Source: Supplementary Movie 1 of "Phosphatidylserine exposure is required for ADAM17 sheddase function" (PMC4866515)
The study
The authors ask whether the lipid phosphatidylserine (PS), normally kept in the inner leaflet of the plasma membrane, has a role in the activity of ADAM17, a cell-surface protease that cuts other membrane proteins. They use several cultured cell types and several agents known to activate ADAM17.

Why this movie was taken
It tests one such agent, melittin (1 µM), on live human HaCaT keratinocytes. The dye pSIVA (green) is in the medium; it cannot enter intact cells and fluoresces only when bound to PS in a lipid bilayer, so it reports PS on the outer leaflet. The grey image appears to be transmitted light. Single panel, confocal, 60x oil objective, 37 °C, one image every 30 or 60 s. The printed clock runs from 00:00 to 45:00, apparently min:s. Cells were pre-incubated for 15 min before melittin; whether the clock includes this period is not stated. A scale bar is drawn without a printed length (10 µm in the matching figure).

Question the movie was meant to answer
Does the pSIVA signal on the cells change after melittin, and if so when, where and for how long?

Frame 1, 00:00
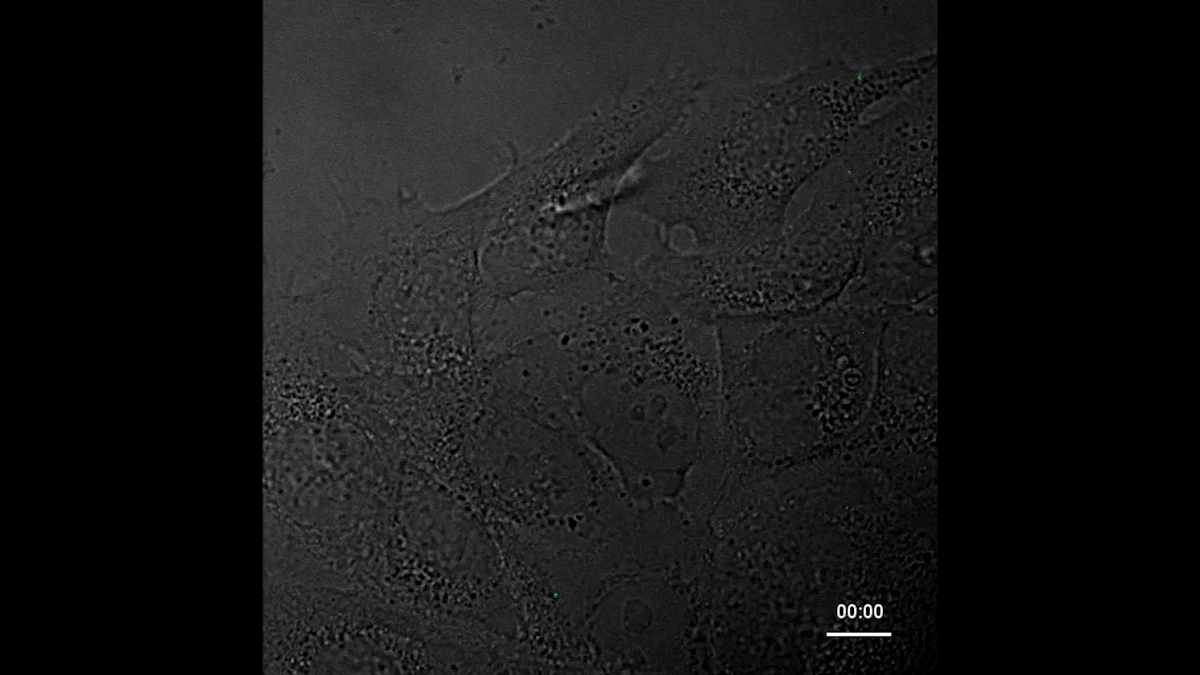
These HaCaT keratinocytes form a spread epithelial sheet with a free margin. In healthy cells, ATP-driven flippases keep returning PS to the inner leaflet, while scramblases, usually quiet, can let it flow outward, often when cytosolic calcium rises. ADAM17 sits in this same membrane with its catalytic domain outside, where it releases growth factors such as TGF-α and amphiregulin, so outer-leaflet PS would be placed to meet it. Melittin, an amphipathic bee-venom peptide, inserts into bilayers and can perturb or permeabilise them. The experiment asks whether a 1 µM dose brings PS to the surface, and whether the cells can take it back; pSIVA binding is reversible, so in principle it can report both.

At this point the cells keep almost all their PS hidden: pSIVA marks only a few isolated specks, with no continuous outline on any cell. The specks could be local exposure, membrane debris or background. The cells look intact and adherent, with smooth nuclei containing nucleoli, granules and vesicles clustered around them, close cell-cell borders, and thin lamellae and fine projections at the free margin. None is rounded or blebbing. This serves as the low starting point, though the clock does not establish whether melittin is already present.

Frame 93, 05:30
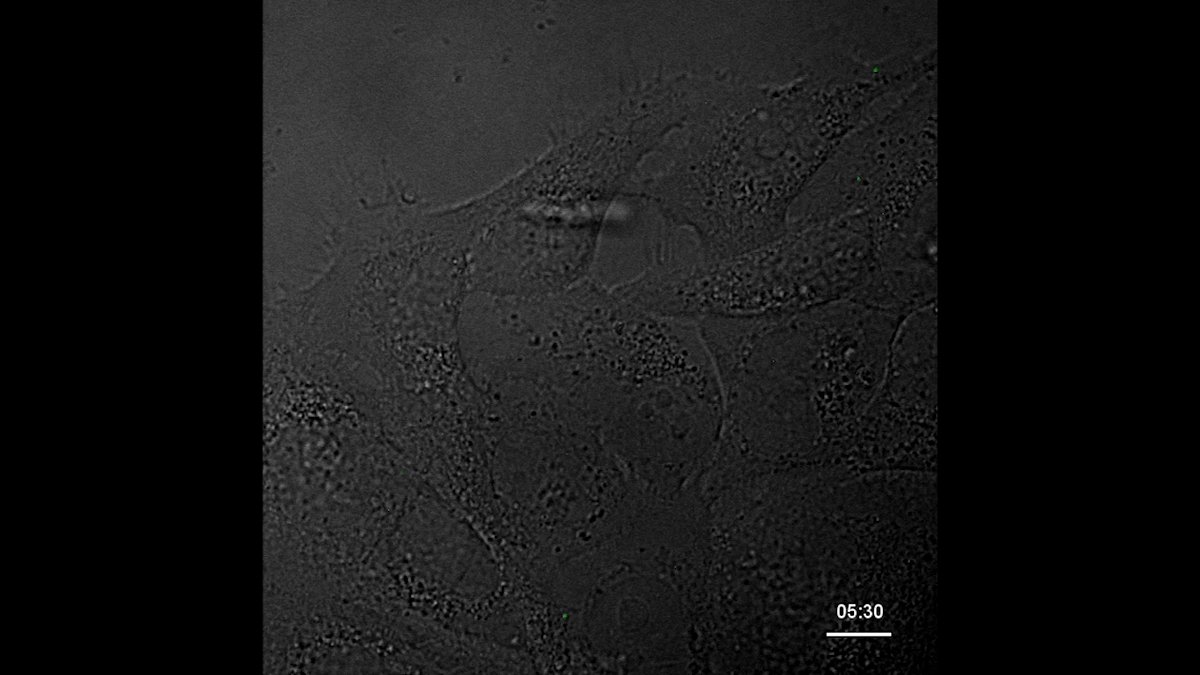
The keratinocytes are still holding PS on the inner leaflet: over five and a half minutes pSIVA stays confined to a few specks, and no cell gains a membrane outline. Three specks recur near their earlier positions and drift slowly with the sheet, so they are probably small attached particles or local patches of exposed PS rather than random noise. If melittin is already present, it has not yet caused detectable scrambling; if not, this simply extends the baseline.

Meanwhile the cells are actively remodelling. The large central cell's border bows outward on both sides, smooth and convex, and its granules redistribute, moving so much that their pattern is largely replaced within two minutes. Above it, the cells draw apart around a small gap, which is as smooth as the bare substrate outside the sheet; it roughly doubles in width between 03:00 and 05:30, and fine parallel lines left across it are probably retraction fibres. Fine projections at the free margin also rearrange. Such movement probably reflects actin-driven edge motion and intracellular transport, and with no blebbing it argues against gross membrane failure.

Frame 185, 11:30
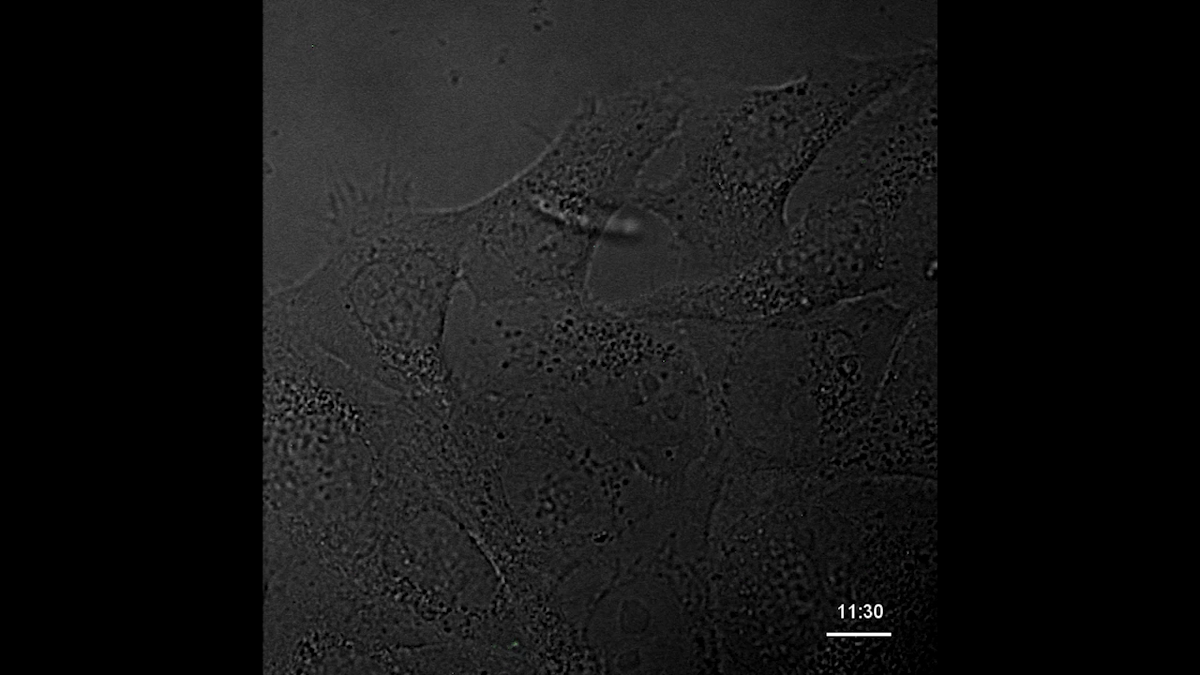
The keratinocytes still keep PS away from the dye: by 11:30 no cell has a pSIVA outline. The earlier specks do not build into patches. The one beside the lower nucleus lasts until about 07:30 and then disappears, and only a faint speck elsewhere near the lower cells is present at the end. Such isolated, short-lived signals fit drifting particles or tiny transient exposures better than a spreading scramblase response, although loss from the focal plane could also remove them.

Cell-shape remodelling continues gradually. The central cell's granule cluster spreads toward its left side, probably by transport along microtubules, and its left border straightens toward a pointed upper corner. The gap above stays open and becomes smoother as most of the fine parallel lines crossing it fade, as expected if retraction fibres detach or are reeled in. At the free margin, the edge bows inward between attached regions, as expected of actomyosin tension between adhesions. Granules keep moving briskly in every cell, and there is no blebbing or rounding to suggest lysis.

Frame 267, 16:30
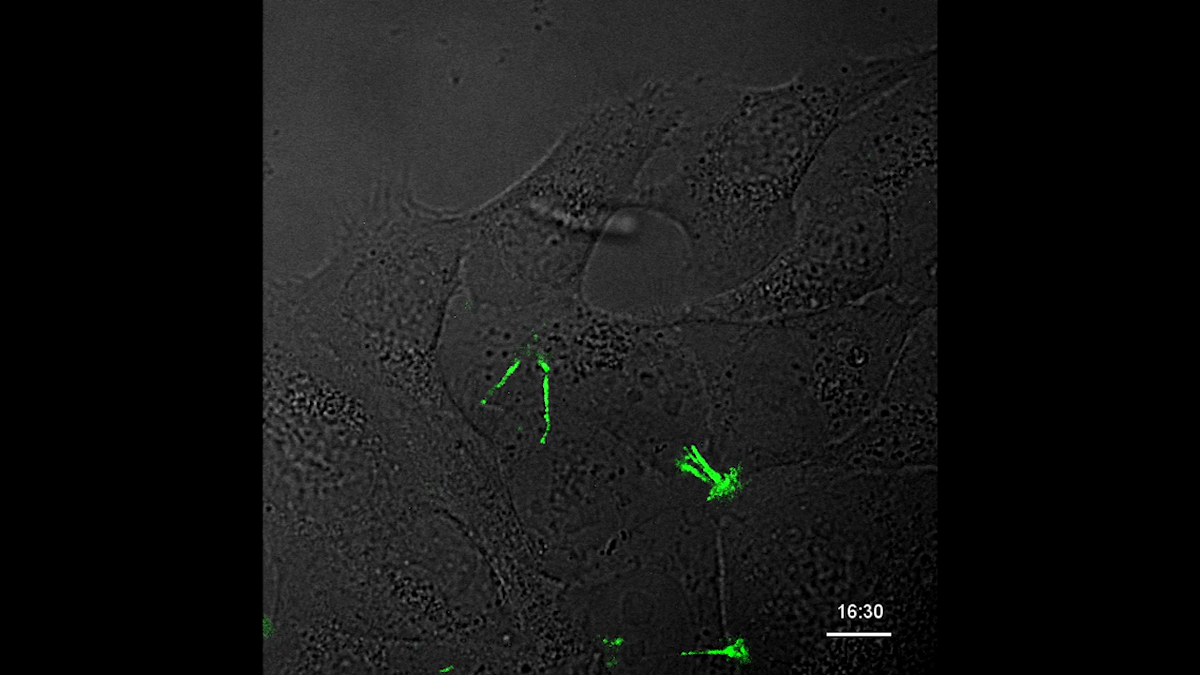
The keratinocytes now begin exposing PS, abruptly and only in certain places. No pSIVA signal builds up through 16:00, yet 30 s later it marks two beaded strands converging beside the central cell's granule cluster, a fan of filaments where that cell meets its neighbours, and smaller patches near the lower cells. This timing suggests that the clock includes the 15-minute pre-incubation and melittin arrived at about 15:00, making the earlier notes probably baseline; HaCaT cells given ionomycin in a companion recording with the same schedule also start to respond between 15:30 and 16:30.

The linear shapes suggest PS on thin membrane folds, filopodia or retraction fibres lying over or under the cells, though the strands have no clear counterpart in transmitted light. Melittin may disturb lipid packing directly or raise calcium and activate a scramblase such as ANO6; it is also described as an activator of purinergic P2 receptors, which can drive ANO6 scrambling (PMC6927242). The movie cannot separate these. Most membrane remains unmarked, no cell blebs or rounds up, and adherent membrane debris remains possible for some strands. Because unbound pSIVA is dark, a lack of diffuse fluorescence inside the cells says little about leakage.

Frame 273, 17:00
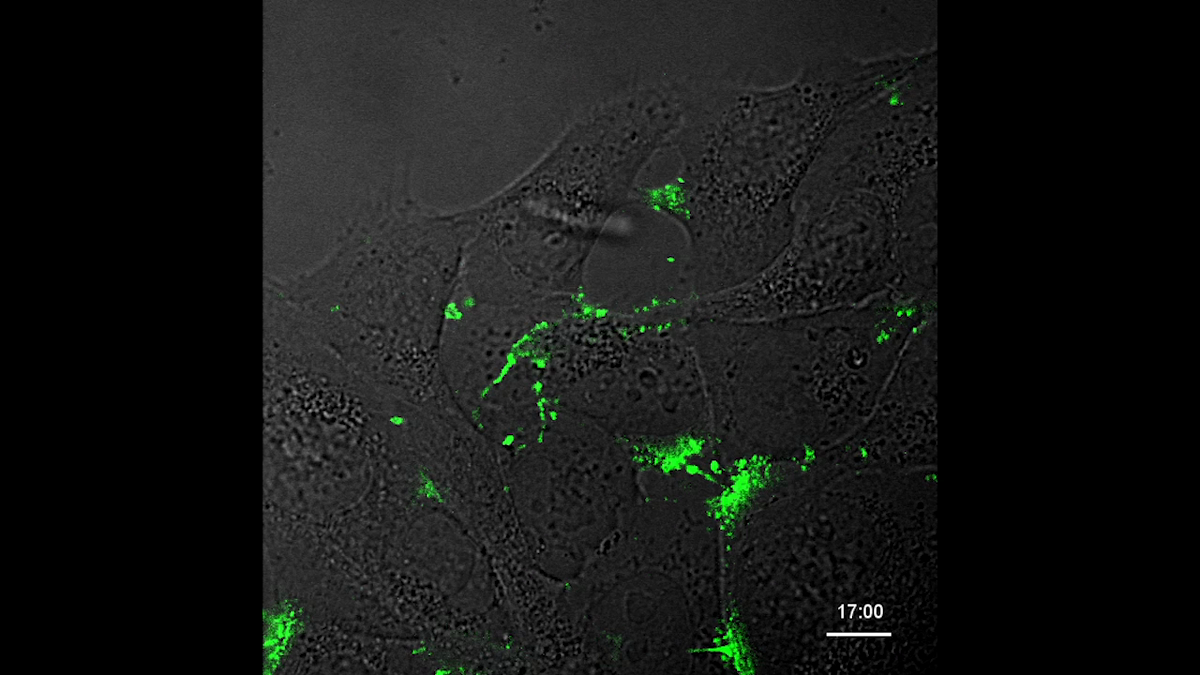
The keratinocytes' PS exposure is now spreading through the sheet. Within 30 s, pSIVA marks several cells, mostly where they meet or overlap: a double row of puncta follows the central cell's border facing the gap above, and dense granular patches occupy the junction below. This simultaneous, border-linked response makes drifting debris a poor explanation and favours a shared trigger, probably melittin acting directly on bilayers or through calcium-activated scrambling.

The exposed membrane also changes form. One strand beside the granule cluster breaks into beads while the other joins the border signal, and the filament fan gives way to two patches linked by a beaded thread. This could reflect thin tubules or retraction fibres pearling into vesicles, although shedding is not resolved. Cell borders sharpen, and granules shift farther in 30 s than they did before, so the cell bodies are probably starting to thicken or contract. Broad cell surfaces stay unmarked, so exposure remains local; whether small molecules already cross the membrane cannot be told from this dye.

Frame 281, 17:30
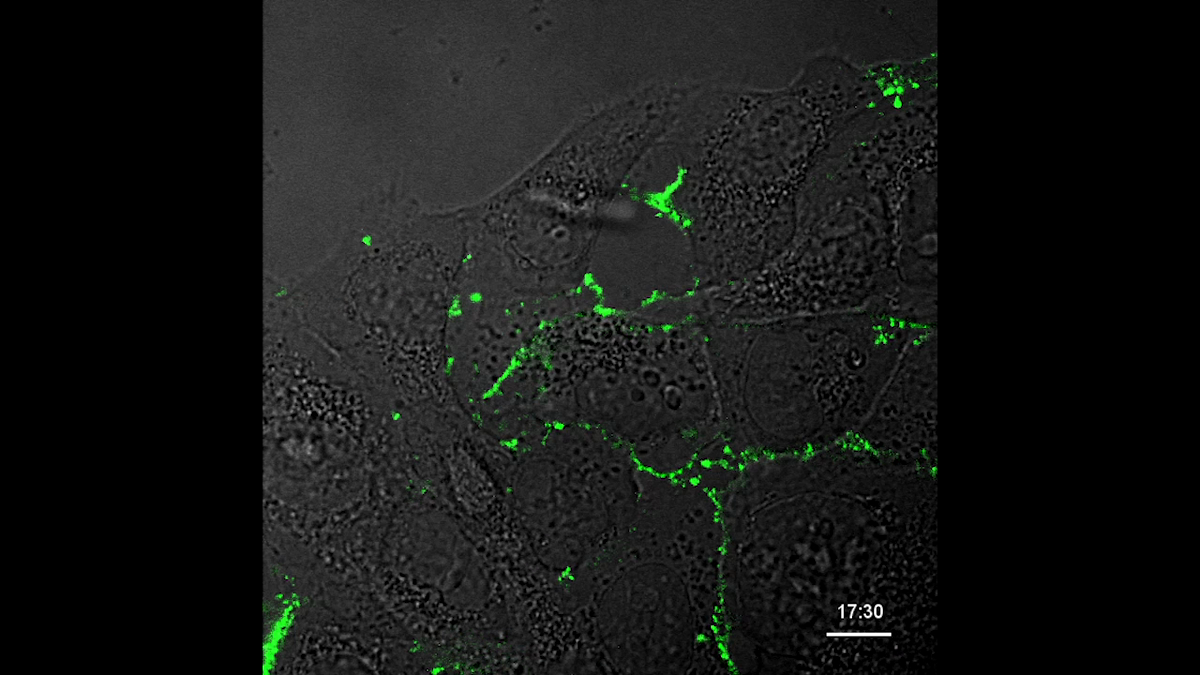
The keratinocytes now expose PS along whole stretches of cell border. Within 30 s, pSIVA forms nearly continuous beaded lines beneath the central cell, rightward between its neighbours and down between the lower cells, in place of the dense junctional patches. Nuclei and nucleoli come into view in several cells at once, while particles lying outside the sheet look unchanged, so the cells themselves are probably altering, by thickening and displacing cytoplasm. The optical section would then cut steeply standing lateral membranes that earlier appeared as broad, sloping overlaps, and the patch-to-line change need not mean that PS moved or was taken back. The bead pattern may reflect microvilli and folds packed along the contacts, where paired membranes also concentrate signal.

One strand beside the granules persists while its partner largely fades, by PS loss or movement. pSIVA also follows parts of the rim of the gap above the central cell, on membrane that faces medium rather than a neighbour. Most broad surfaces remain unmarked.

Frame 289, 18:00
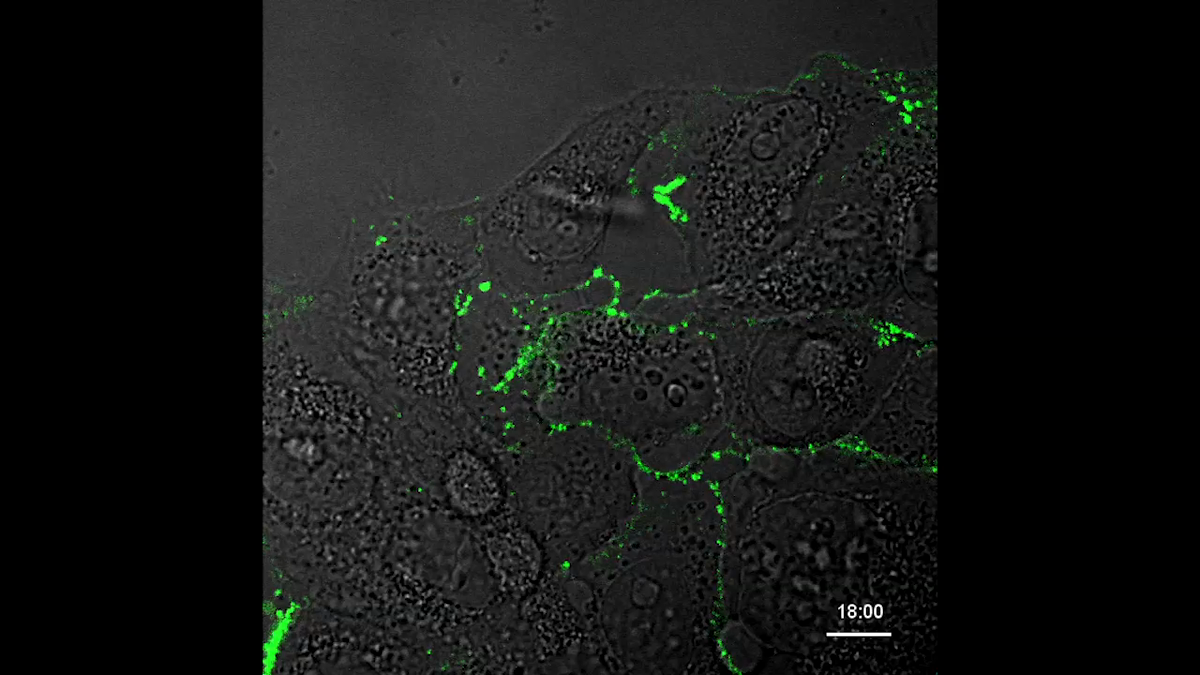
The keratinocytes' PS exposure now reaches membrane outside the contacts: pSIVA traces a thin line along part of the free margin, where there is no neighbour, and scattered fine puncta appear at the sheet's other edge. The response therefore does not require cell-cell contact, which fits a trigger acting on the whole plasma membrane. In the central cell, the strand beside the granules broadens into a mesh of puncta that curves around the thick cell body, so it probably lies on sloping or folded surface membrane rather than on a separate fibre.

The cell interior reorganises at the same time. In the cells below the central one, granular cytoplasm gathers into two rounded, sharply bordered, granule-packed bodies, about 8 µm across if the bar is 10 µm, and nuclear outlines and nucleoli stand out across the sheet. Particles outside the sheet keep their appearance, so this is not simply refocusing. Calcium entry or swelling could contract the cortex and herniate granular cytoplasm upward, as in a filled bleb.

Smooth, rounded bulges also stand out, one outlined by pSIVA at the gap above the central cell, others beside the lower borders. These could be early blebs, where membrane detaches from the cortex. Missing dye inside does not rule out leakage.

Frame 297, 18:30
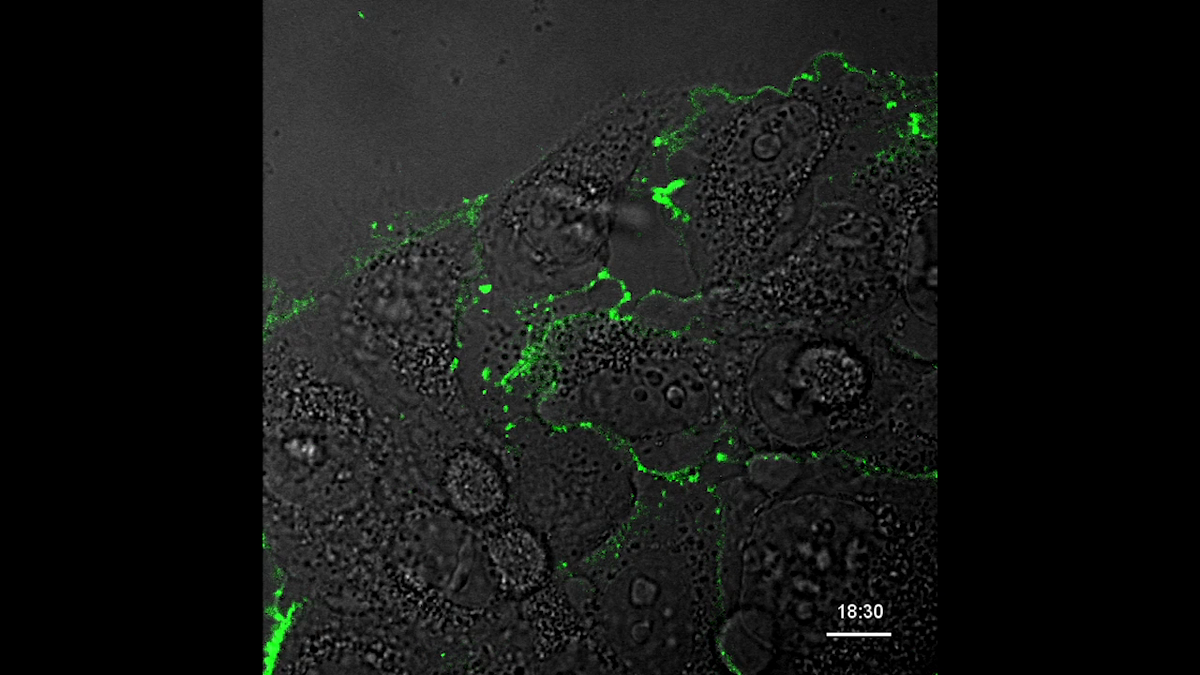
The keratinocytes are now exposing PS along much more of the sheet's free edge. Over 30 s, the thin pSIVA line on the upper margin becomes nearly continuous and turns inward along a cell flank, while the opposite side of the margin, marked by sparse puncta before, gains a granular band. This strengthens the case that contacts are not required and that melittin acts on membrane across the sheet.

Exposure does not rise everywhere: pSIVA largely disappears from the upper border of the central cell's right-hand neighbour, including a dense cluster, and weakens between the lower cells. Reversible binding would allow PS retrieval, but that neighbour's cytoplasm is also rearranging: a round, granule-packed body with a dark rim now bulges over its nucleus, like the two below the central cell. As such cells thicken and change shape, marked membrane can simply leave the optical section.

The smooth bulges beside the lower cells grow larger and rounder, favouring blebs inflated by cytoplasmic pressure or swelling over static overlaps. Their interiors carry no bound pSIVA.

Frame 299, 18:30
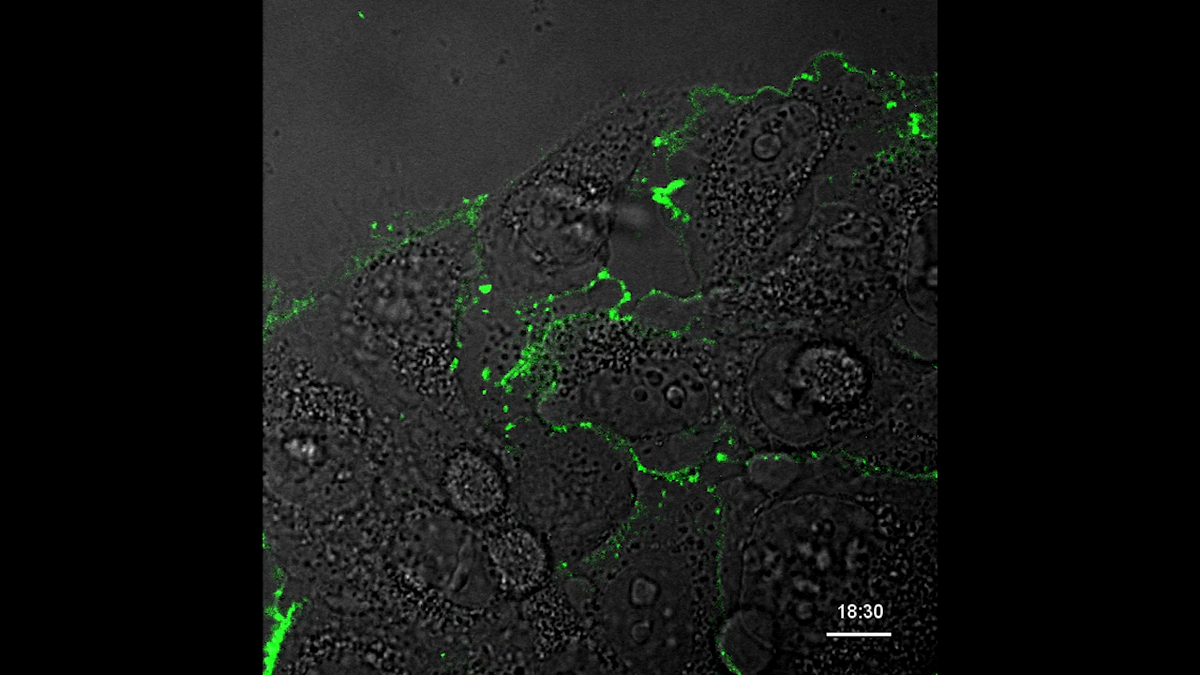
The keratinocytes show no new response here: the clock still reads 18:30, and every pSIVA-marked border, punctum and granule is where it was, down to the fine grain. This is probably the same exposure repeated, so it says nothing about whether PS exposure has reached a plateau, and it should not be counted as evidence that the signal is stable.

The state it holds is still informative. About 3.5 min after the presumed melittin addition, the cells show outer-leaflet PS mainly along contacts, the free margin and the punctate mesh on the central cell's flank, while nuclear envelopes and cytoplasmic vesicles carry no bound pSIVA. If the dye had entered freely it should have lit PS-bearing internal membranes, so most cells probably still keep out a protein-sized probe, although small pores that pass ions such as calcium would not be detected this way.

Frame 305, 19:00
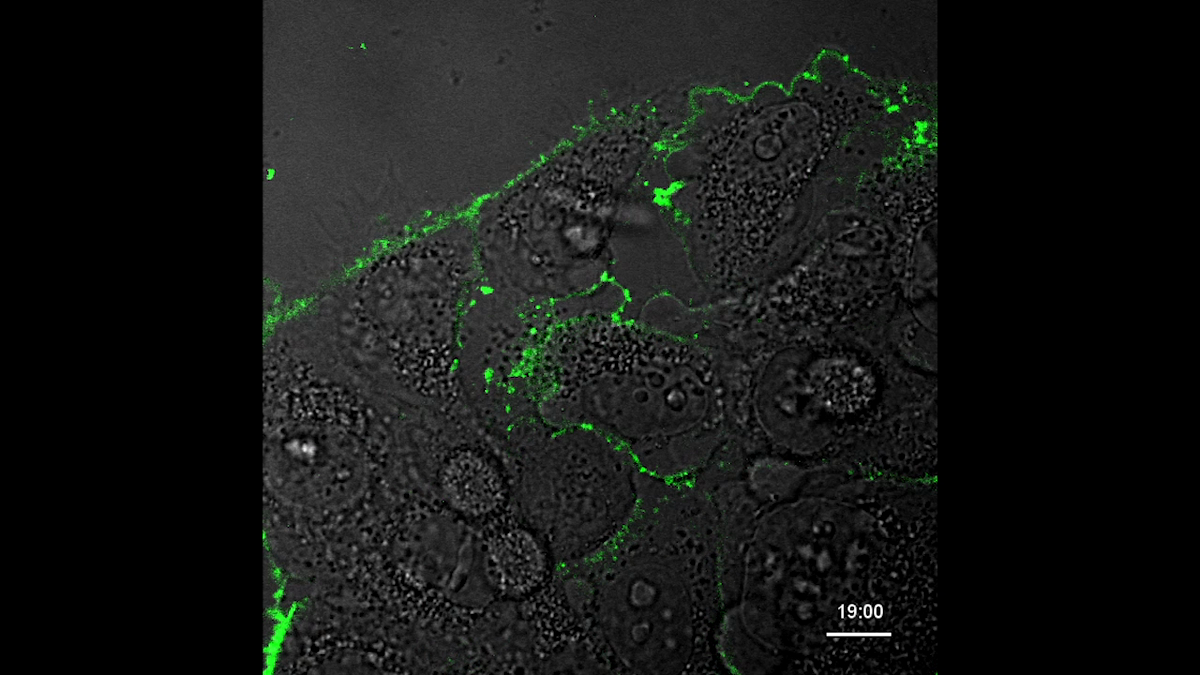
The keratinocytes now expose PS along nearly the whole visible free edge. Within 30 s, pSIVA fills the previously almost bare margin of the cell left of the gap, joining the two marked stretches, while the granular band farther along brightens. Spiky puncta extend outward among fine projections, so the exposed membrane probably includes filopodia or retraction fibres, perhaps uncovered as the edge pulls back. Particles on the bare area outside look the same as before, so the gain is unlikely to come from refocusing.

pSIVA is fainter between the lower cells and under the central cell's right-hand neighbour. PS retrieval is possible but not established, since those borders are being pushed aside by growing bulges. The straight strand beside the central cell's granules breaks into clumped puncta, consistent with membrane beading.

The bulge at the gap becomes a rounder dome, about 7 µm wide, with a thin pSIVA rim, supporting blebbing there, but the lowest bulge loses its circular outline, so inflation is not uniform. Granules inside the cells now shift much less between images than before the response, an early sign that internal movement is slowing.

